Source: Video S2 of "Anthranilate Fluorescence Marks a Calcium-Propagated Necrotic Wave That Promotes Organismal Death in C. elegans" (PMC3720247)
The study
The authors follow the natural blue fluorescence of the nematode Caenorhabditis elegans through life and death, ask which substance emits it, and test which cell-death and signalling genes affect it. In healthy young adults this fluorescence lies in gut granules, lysosome-related organelles of the intestinal cells.

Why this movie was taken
It is part of the basic description of blue fluorescence in worms dying of injury rather than old age. One young adult wild-type worm is filmed while dying of desiccation. No dye or reporter is mentioned: blue is the worm's own fluorescence, which the study views through a DAPI filter set (excitation 300-400 nm, emission 410-510 nm). Single panel. The printed clock runs from 00:00:00 to 01:03:00 over 22 frames, about 3 min apart if evenly spaced; the caption says "several hours". No scale bar is shown, and head and tail are not labelled. The main text also cites this video for killing with a hot wire, but the caption says desiccation.

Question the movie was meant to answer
Does the blue fluorescence change in level or distribution while a young worm dies of injury, and if so, where and when?

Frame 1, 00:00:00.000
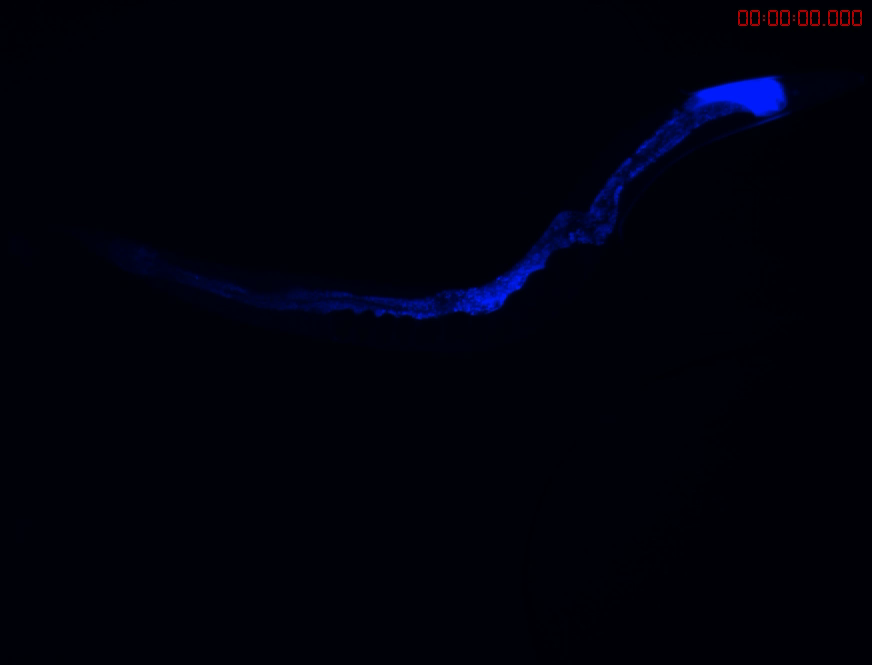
The worm's intestine is a tube of 20 large epithelial cells, mostly paired in rings around a lumen and coupled by gap junctions. These cells digest, store fat and make yolk. Their gut granules are acidic, lysosome-related organelles that hold the fluorescent material behind a membrane, so a speckled signal reports intact compartments. The experiment asks whether lethal drying changes the level or location of that fluorescence, and whether any change is uniform or passes from cell to cell.

Most of the intestine still looks compartmentalised: a dim, granular ribbon bends along the body, somewhat brighter in one mid-body stretch, while the surrounding body is nearly dark. Cells at one end, however, are already in a different state. They glow intensely and evenly, without resolvable granules, and stop sharply against a granular strip beside them. That edge suggests a boundary between intestinal cells, so injury has probably begun before the clock starts. The blunt end fits the anterior intestine abutting the pharynx, but this is inferred.

Granule contents released into the cytoplasm, perhaps brightening as they leave an acidic store, would explain the even glow. Newly made fluorophore is also possible. The block looks saturated, so its true level and any remaining granules cannot be judged.

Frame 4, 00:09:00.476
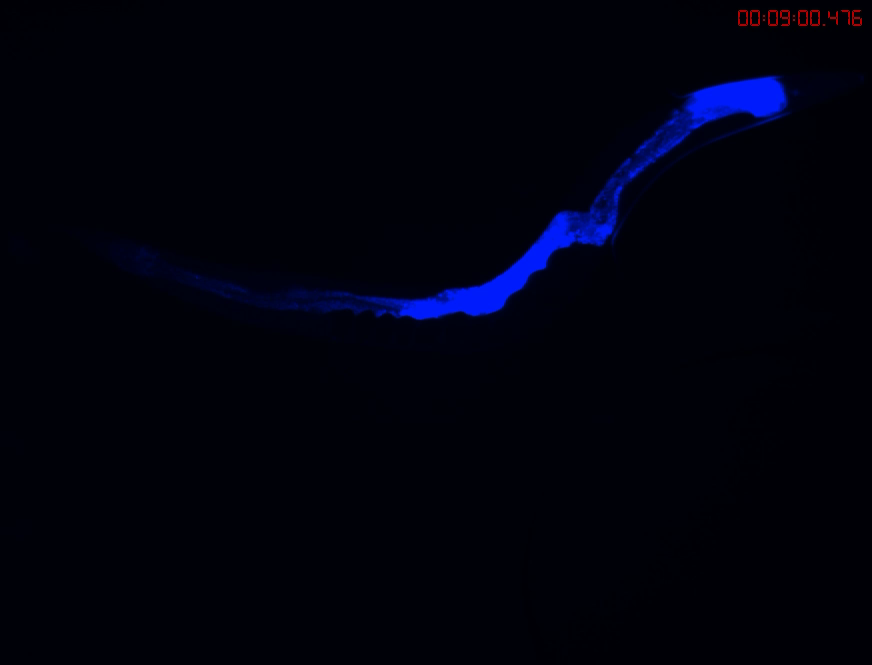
A second group of intestinal cells, in mid-body, is now losing its granular compartmentation, and the change is spreading both ways along the tube. The stretch that was already brightest intensifies by 3 min, while its granules are still partly visible. By 9 min an even glow reaches the kink on one side and extends toward the dim end on the other. A granular patch lags along one edge, so neighbouring cells do not change in perfect step.

Granular cells still separate this region from the first bright block, so one continuous wave from that end is unlikely. A separate local injury probably started it. The strip beside the block is also beginning to fill in.

Such rapid brightening favours granule rupture and unquenching over new synthesis, though neither is shown directly. Intestinal gap junctions carry calcium signals in healthy worms, so calcium could be relaying injury here; staggered drying could also produce this order. Saturation hides any later rise.

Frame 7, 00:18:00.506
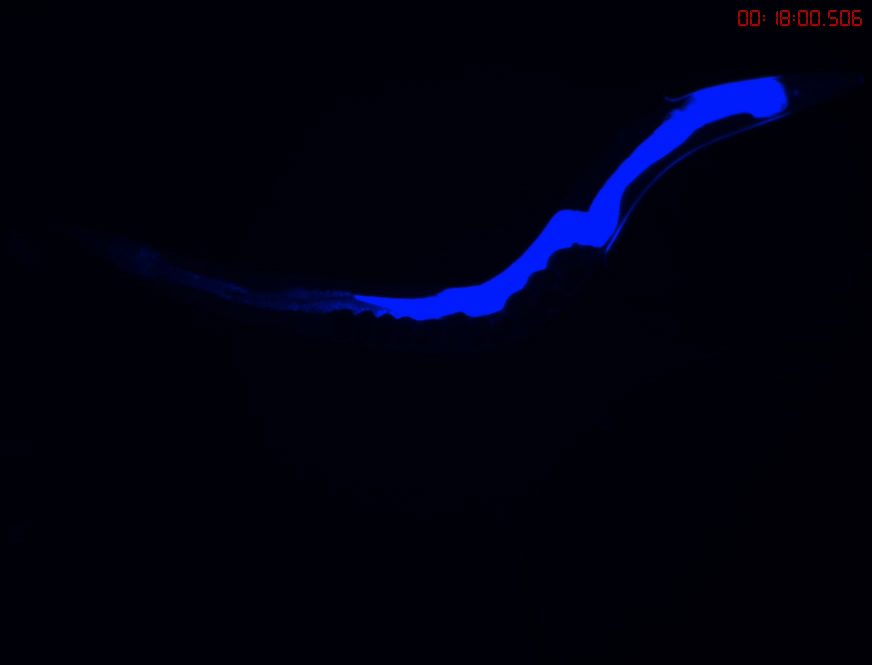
The intestinal cells between the two injured regions have now lost their granular compartmentation, joining both into one evenly glowing stretch. They do not fill as a simple front: by 12 min the glow runs along one side of the tube while the opposite side stays speckled. That fits one cell of each pair failing before its partner. By 15 min only a small granular patch remains midway, as if injury also closed in from both ends, and by 18 min it is gone.

Toward the dim end, the glow reaches an oblique, pointed edge by 12 min and brightens there, but barely advances afterward. It has probably stopped at a slanting cell border, so the cells beyond either have not received the death signal or are still resisting it. Their faint granular signal persists, arguing against a body-wide rise.

The bright signal stays within the intestinal outline, so released material seems largely retained by the cells; faint light nearby may be scatter. Calcium relay and staggered drying both remain possible.

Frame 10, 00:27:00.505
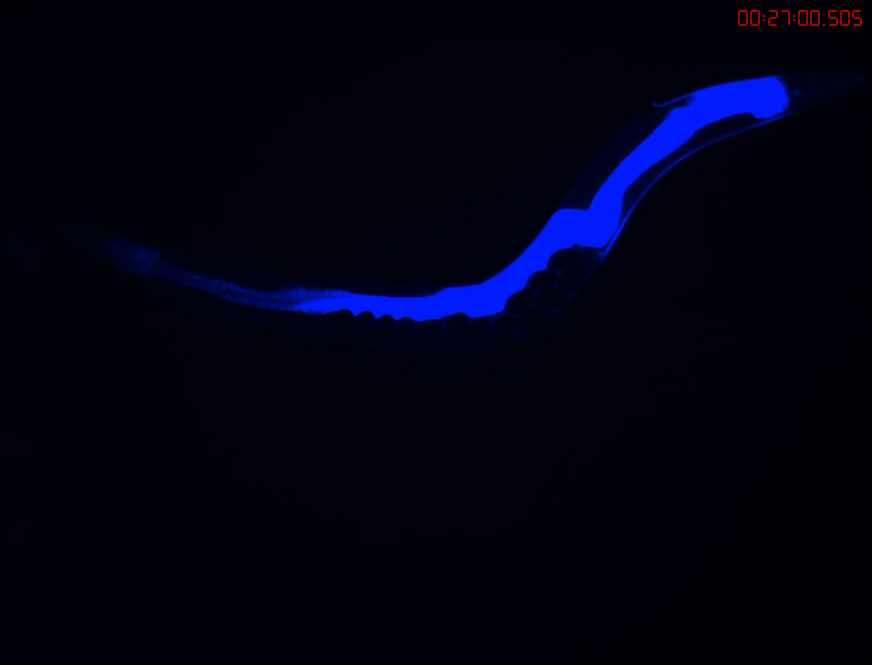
The injury has crossed the slanting border where it paused: the next intestinal cell is losing its compartments, so that border delayed death rather than stopping it. The tissue on the far side of the oblique edge, next to the scalloped margin, starts to rise as the pause ends and is about twice its starting brightness at 21 min. By 24 min it is bright along much of its length with speckles still visible, and by 27 min it glows evenly to a new tapered tip. The strip across the tube follows roughly 4 to 5 min behind, brighter but still speckled at 27 min, supporting failure cell by cell rather than as a smooth front.

A pause followed by rapid change suggests a threshold: a relayed signal such as calcium, or water loss, probably builds until the granules give way. The timing cannot separate these.

The rounded bodies indenting the gut, probably eggs or oocytes, remain dark inside, so the strong response is still intestinal. Their outlines and the dim end of the gut are slightly clearer, perhaps from scatter or a little leakage.

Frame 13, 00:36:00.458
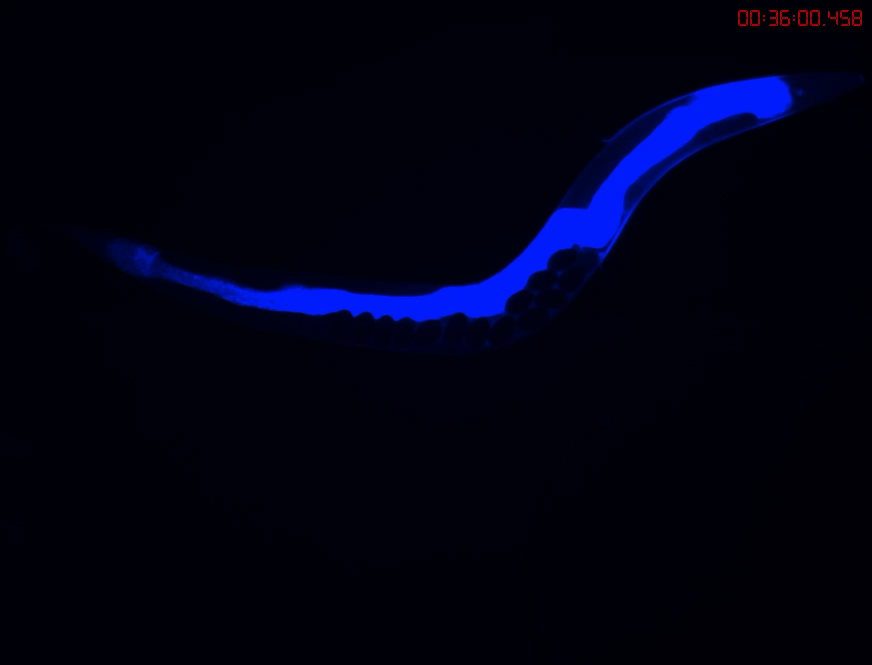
The lagging partner has now failed too, so the two sides of this gut segment match again and the injury is entering the next cells toward the dim end. The strip opposite the tapered tip brightens at 30 min while still speckled and glows evenly by 33 min. By 36 min the glow runs on into the narrowing tube, grading into granular cytoplasm rather than stopping at a sharp border. Those cells probably still hold intact granules beside ruptured ones.

The swollen segment at the far end nearly doubles in brightness, with a brighter wedge where it meets the narrow tube. The body beyond it tapers to a fine point, while the body beyond the first-injured block ends in a blunt, rounded tip. This is therefore the tail, and the segment is probably the last ring of gut cells before the rectum. Tissue beside the gut here barely brightens, so early failure of these cells is more likely than spread light.

The eggs or oocytes stay dark while the tissue around them brightens, consistent with slight leakage or scatter. A thin line lengthening along the body edge beside the anterior gut may mark a receding liquid film. It passes cells that failed more than 10 min earlier, so it trails the failures there, though drying in general remains possible.

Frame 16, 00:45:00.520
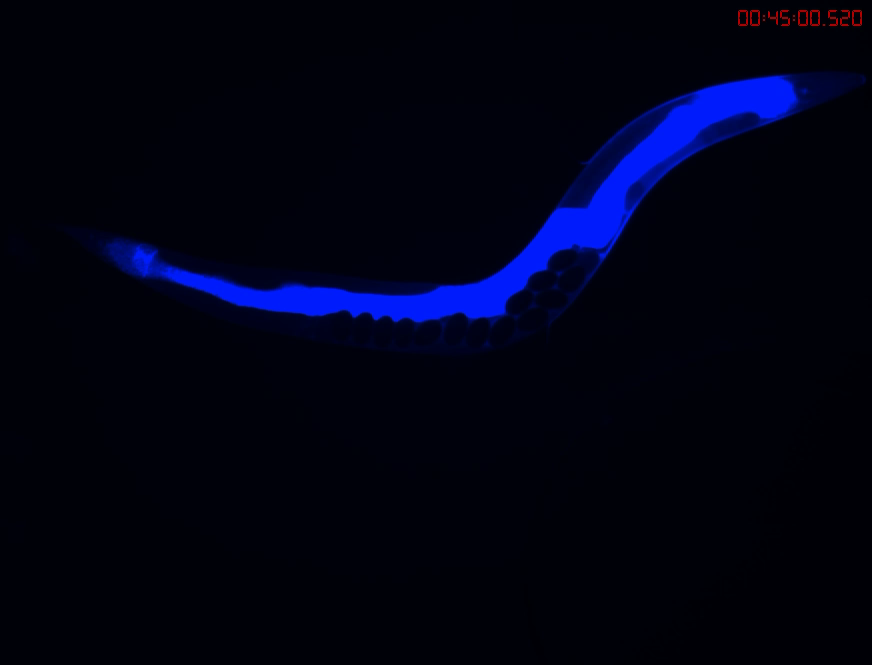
The last narrow gut cells are now losing their granular compartments, so injury has run tailward through almost the whole remaining tube. At 39 min the cytoplasm grades from even glow into speckles. By 42 min speckles persist only toward the far tip, and by 45 min the cells glow evenly almost to it. The glow covers about 1% of body length per minute here, without the pause seen at the slanting border, so granules probably rupture progressively within cells as the injury advances.

The terminal segment also brightens, most at its wedge, which leads the neck of gut beside it by only two or three minutes. Wedge and neck both reach five to six times their starting level, so the neck's dimmer look probably reflects thin gut rather than unresponsive cells. A separate tail-end injury remains possible. In young adults killed with peroxide these waves usually run head to tail; other starting points and mixed waves become commoner with age (PMC5863043).

The eggs or oocytes stay dark inside while surrounding tissue brightens slightly, and the head in front of the first-injured block is starting to brighten too. Scatter or limited leakage would explain both. The strong response remains intestinal; calcium relay and staggered drying are still unresolved.

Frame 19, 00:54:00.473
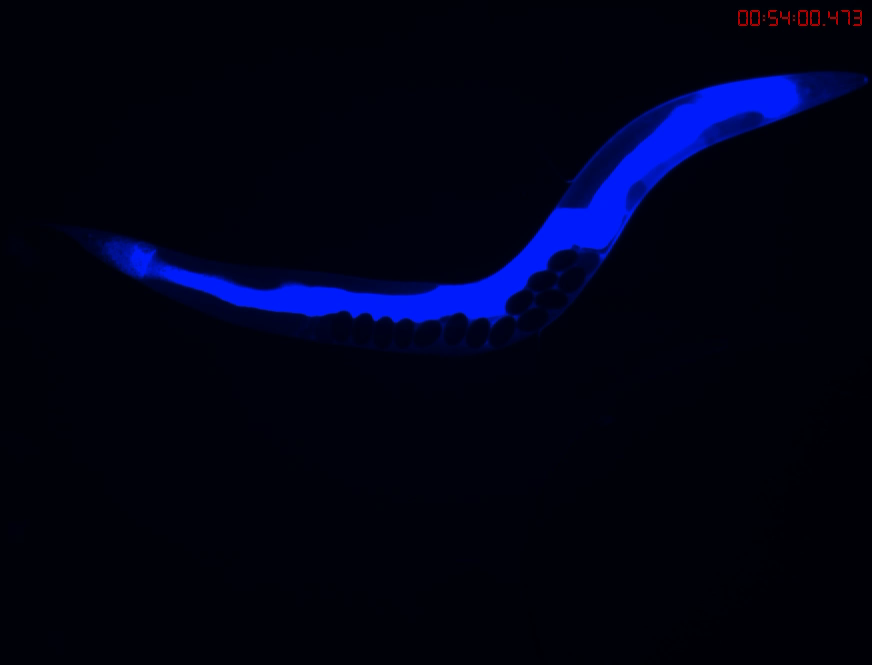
The wave through the gut is essentially complete, and the slower change is now around the intestinal cells. The tube keeps its even, saturated glow with no granular stretch left to recruit except near its far tip, where the gap to the wedge narrows slightly. Any further rise or fall within the bright cells would be hidden.

The head tissue in front of the first-injured block brightens by more than half, and the block's front face, a clean edge at the start, now grades into it. The narrow strip along one side of the anterior gut and the seams between the eggs or oocytes also gain signal, while the gonad-like strip opposite is almost level and egg interiors stay dark. Slow leakage from the cells that failed first fits this unevenness better than scatter alone, though light from a gut still brightening beyond saturation is not excluded. Most other gut edges stay sharp, arguing against massive rupture along the whole tube. The terminal segment at the tail brightens by about a third and stays mottled, so it may hold some intact granules.

A small spur creeps along the body surface, probably a receding liquid film, past gut that failed over 30 min earlier. That weakens a simple link between this film edge and local granule failure, though not drying in general.

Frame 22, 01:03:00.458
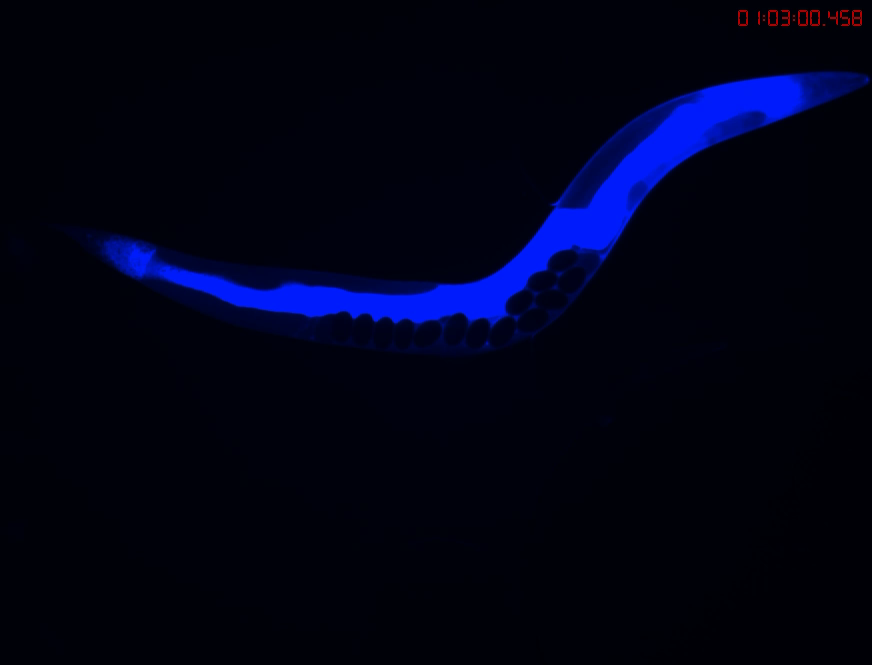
The intestine has reached the end state of this injury: no granular stretch of the main tube is left to recruit, and its outline barely changes except at the head end. Along most of the tube the cells still hold their bright contents within sharp borders, so loss of granule compartments has not led to visible collapse of the tissue. No clear decline is visible either, though saturation could hide one.

What continues is a slow brightening beside the cells that failed first. The head tissue gains about a quarter, fading smoothly with distance from the gut's blurred front face, and the ovals and narrow margin along one side of the block gain signal, while the long gonad-like strip opposite has nearly levelled off. That unevenness fits gradual leakage into limited spaces, but gut lying above or below these tissues could also scatter light into them. Egg or oocyte interiors remain dark.

The mottled terminal segment at the tail brightens slightly without becoming even. It now has nearly seven times its starting signal, which stray light alone would hardly give, so it is probably gut failing more slowly or less completely. Overall, fluorescence rose sharply and regionally, spreading through the gut from at least two sites. Sequential failure is clear; whether calcium or drying set the sequence is not.

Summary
Intestinal cells normally confine their fluorescent material in membrane-bound gut granules, so speckles report intact compartments. As this worm dries, the cells switch region by region to an intense, even glow, probably because granules rupture and their contents brighten on release. At 0 min a block at the head end of the gut has already switched while the rest is granular. A separate mid-body group brightens from 3 min, and by 18 min the two regions have joined. The tailward change pauses at a slanting border from about 12 to 18 min, crosses it by 27 min on one side and by 33 min in the lagging partner, then runs through the narrow gut almost to its end by 45 min. From 18 to 45 min it covers roughly a fifth of the body length. Afterward most of the gut keeps its outline, but the front face of the first block blurs and the head brightens steadily, by leakage or scatter. The terminal gut segment at the tail rises nearly sevenfold but stays mottled.

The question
Yes: both level and distribution change, and the strong change is intestinal. Comparing 0, 18, 36 and 45 min shows a dim, speckled gut becoming bright and even, first at the head end and in mid-body, then toward the tail; 63 min shows the final state. The blunt and finely tapered body ends identify head and tail. The movie answers where and when clearly for this worm, but level only partly. Saturation hides the peak and any later decline, and the first block switched before filming. It does not identify the fluorophore, the moment of death or the trigger. In the study's heat-killed worm the glow spreads along the gut, while in an *inx-16* mutant, lacking an intestinal gap junction protein, it stays near its start and fades. That supports a cell-to-cell relay in heat death but does not test drying. One worm without a control cannot exclude a contribution from repeated ultraviolet exposure.

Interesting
1. Failure begins at two separated sites and converges (0 to 18 min). Local vulnerability or uneven drying could start it independently. Two sites are clear; their cause is not. In peroxide-killed young adults most waves simply run head to tail (PMC5863043). Image a calcium reporter alongside the gut, and injure one chosen cell with a laser.

2. A slanting border delays the change, and opposite sides of the tube switch about 4 to 5 min apart (18 to 33 min). Cells may each have a threshold, with signals passing unevenly between them. The delay is clear; that the border is a cell boundary is probable. Mark intestinal membranes, and compare mutants lacking intestinal gap junctions or calcium release under controlled humidity.

3. The terminal segment at the tail stays mottled at 63 min although the adjoining gut is even. Its nearly sevenfold rise makes stray light an unlikely sole cause; some granules may resist rupture, or the segment may lie out of focus. I am unsure. Use a granule-membrane reporter and an acidity dye, with shorter exposures and confocal sections.

